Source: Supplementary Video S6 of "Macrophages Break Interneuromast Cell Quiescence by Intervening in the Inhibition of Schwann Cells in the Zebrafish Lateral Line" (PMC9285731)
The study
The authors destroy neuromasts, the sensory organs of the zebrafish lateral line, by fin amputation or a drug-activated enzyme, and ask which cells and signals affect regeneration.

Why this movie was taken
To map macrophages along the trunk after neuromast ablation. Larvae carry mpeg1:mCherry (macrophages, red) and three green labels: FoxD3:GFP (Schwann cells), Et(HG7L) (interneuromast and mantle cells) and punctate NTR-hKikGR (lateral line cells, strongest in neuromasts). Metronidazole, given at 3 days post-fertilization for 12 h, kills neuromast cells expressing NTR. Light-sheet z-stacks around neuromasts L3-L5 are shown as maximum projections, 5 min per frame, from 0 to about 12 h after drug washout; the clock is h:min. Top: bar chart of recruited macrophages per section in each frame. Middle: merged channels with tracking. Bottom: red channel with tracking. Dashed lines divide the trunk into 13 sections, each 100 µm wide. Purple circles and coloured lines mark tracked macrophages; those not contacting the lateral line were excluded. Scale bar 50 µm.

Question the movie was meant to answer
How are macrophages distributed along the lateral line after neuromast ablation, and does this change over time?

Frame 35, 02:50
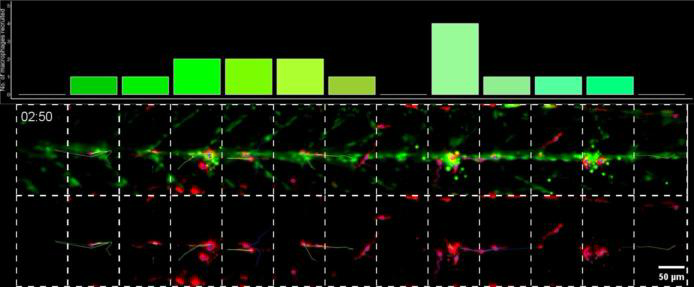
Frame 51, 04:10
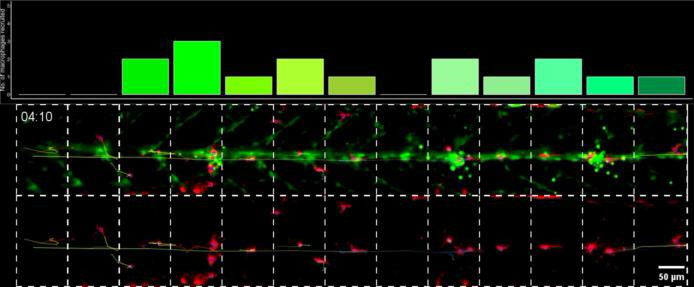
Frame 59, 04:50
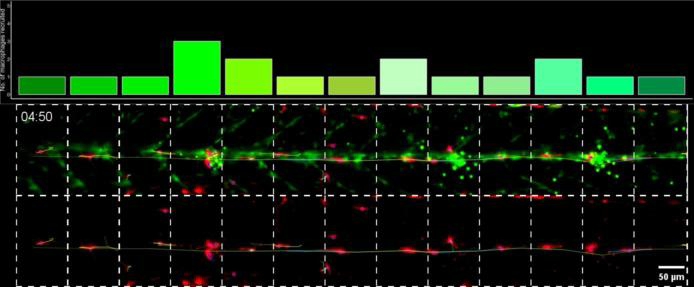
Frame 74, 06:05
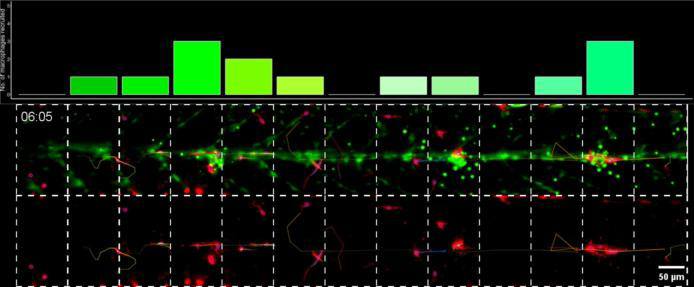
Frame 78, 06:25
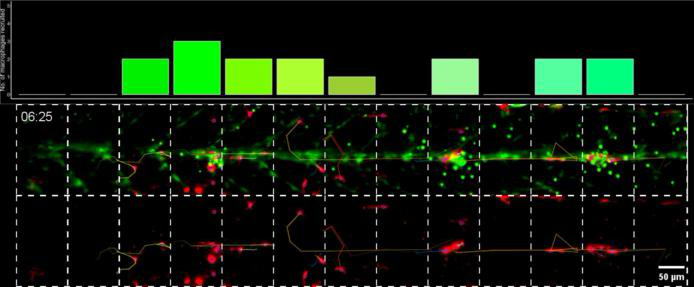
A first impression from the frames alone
One macrophage runs about 1.1 mm along the cord at nearly 20 µm/min and ignores two injured organs. An elongated body and an extra count advance about one section per 5-min frame, and a long trace spans the cord. Other macrophages creep at about 1 µm/min in the same period. The speed is high for a tissue macrophage, and it does not stop at the first two organs although residents sit there. It could be a distinct mpeg1-positive subtype, a cell confined in the gap between Schwann and interneuromast layers, or one insensitive to local cues until it meets a particular signal. Later runs at 9-20 µm/min mean the speeds may form a continuum.

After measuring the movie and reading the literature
A fast macrophage run along the lateral line
In one zebrafish larva with drug-damaged lateral line organs, something that looks like a single immune cell runs about 1.1 mm along the cord in an hour, though a relay of cells past the second organ is not excluded; the authors already named this fast behaviour "Flash" and plotted such speeds.

Most macrophages near damaged lateral line organs sit still or creep. The first reader noticed one that seemed to run the length of the field. The tests that would settle this, faster imaging or marking of single cells and an undrugged wide-field larva, do not exist in this paper's movies.

What is seen is one run among the 16-19 macrophages the authors count per frame. Between clock 04:15 and 05:15 a bright, elongated signal goes from the left edge past neuromasts L3 and L4 to L5: 1,096 µm in 60 minutes, 18 µm/min by fit. Neighbours stay put, so it is not drift. It beat eight of eight frame-shuffled searches, narrowly (57.7 against 53.5); no other candidate in the cord did. Frame 62 is an exact repeat of 61, so one step covers ten minutes.

Whether it is one cell is less sure. Extra red signal is present at all 12 positions, but varies from 73 to 165 and is lowest at the end. Just past L4 a cell stays at 475-481 while the resident at 500 vanishes and a bright cell appears near 560. Residents also sit further back after passage at three places, as a relay would leave them. The cell near 560 is brighter than the vanished resident, and the authors' overlay joins that resident to the cell returning to L4, but the authors corrected links by hand. I give a single runner 0.65 and a relay 0.3. With a relay at L4, the cell would have stopped at an injured organ, so "ignores two organs" would be false.

The behaviour is already in the paper. "Flash" macrophages make swift one-way movements. Supplementary Figure S6D marks one in Video 5, where I found that run, about 12 µm/min by the scale bar, and a second runner. Figure 7C plots straight cells up to about 89 µm/frame, near my 90-92; that the top point is this cell is inference.

The explanations are untested. Speeds spread without a clear gap in Figure 7C, giving no reason from speed alone for a separate type. Metaphocytes are fast mpeg1+ cells, but were described in older skin. Figure 8 shows still images of macrophages on top of or between the layers; this projection cannot place the runner. The nearest other paper opened reports trunk macrophages using vessels as tracks. What is left as new is a description of one run, so I score it low.

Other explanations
1. Relay of two or more cells, most likely at L4 (frames 61-63). Probability 0.3. For: the cell at 500 vanishes as one stays at 475-481; residents shift back at three places; excess at 61 persists. Against: the blob at 556-561 is brighter than the cell at 500 as isolated blobs; the authors' links disagree.

2. Drift, splice or repeated frames making the run. Probability below 0.05: neighbours are static and repeats only hold the picture.

The following concern kind of cell or mechanism, compatible with the best reading:
3. Distinct subtype such as metaphocyte, about 0.1. For: metaphocytes are mpeg1+ and reported faster than skin macrophages. Against: described as rounded or amoeboid, from older fish skin; no marker here; Fig 7C speeds spread without a clear gap.
4. Confinement between Schwann and interneuromast layers: cannot tell. Fig 8C shows a macrophage there, Fig 8A-B show most on top; none is this cell.

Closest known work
Nearest: PMC9285731 (source, opened). Same: fast one-way runs along the cord, named Flash, speeds plotted. Left as new: only the description of this one run's length and the organs it passes.
PMC7604347 (opened at keyword passages): trunk macrophages and neutrophils migrate along the outer surface of vessels; ventricular macrophages average 2.1-2.4 µm/min. Differs: vessels, not lateral line; slower averages at the heart.
PMC7237208 (opened at keyword passages): highly motile mpeg1+ metaphocytes in skin. Differs: stage, tissue, shape.
PMC7820375 (opened at keyword passages): macrophages enter injured neuromasts within 20 min. No cord runs in the passages read.
PMC7917198 (opened at keyword passages): macrophage migration to tail wounds; no comparable speed retrieved.

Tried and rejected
Drift and splicing: rejected.
Further runs in this movie: no others exceeded the shuffled maximum.
Off-cord comparison: unequal red density, not decisive.
Registering Video 5 to 6: best 0.30, no clear peak.
Brightness as proof of identity: not decisive; excess varies 73-165.
Backward shift of residents: noticed after the fact, three places, no null computed; kept only as a point for relay.
Searches for macrophages running along nerve or lateral line: none closer than the source by title and abstract.

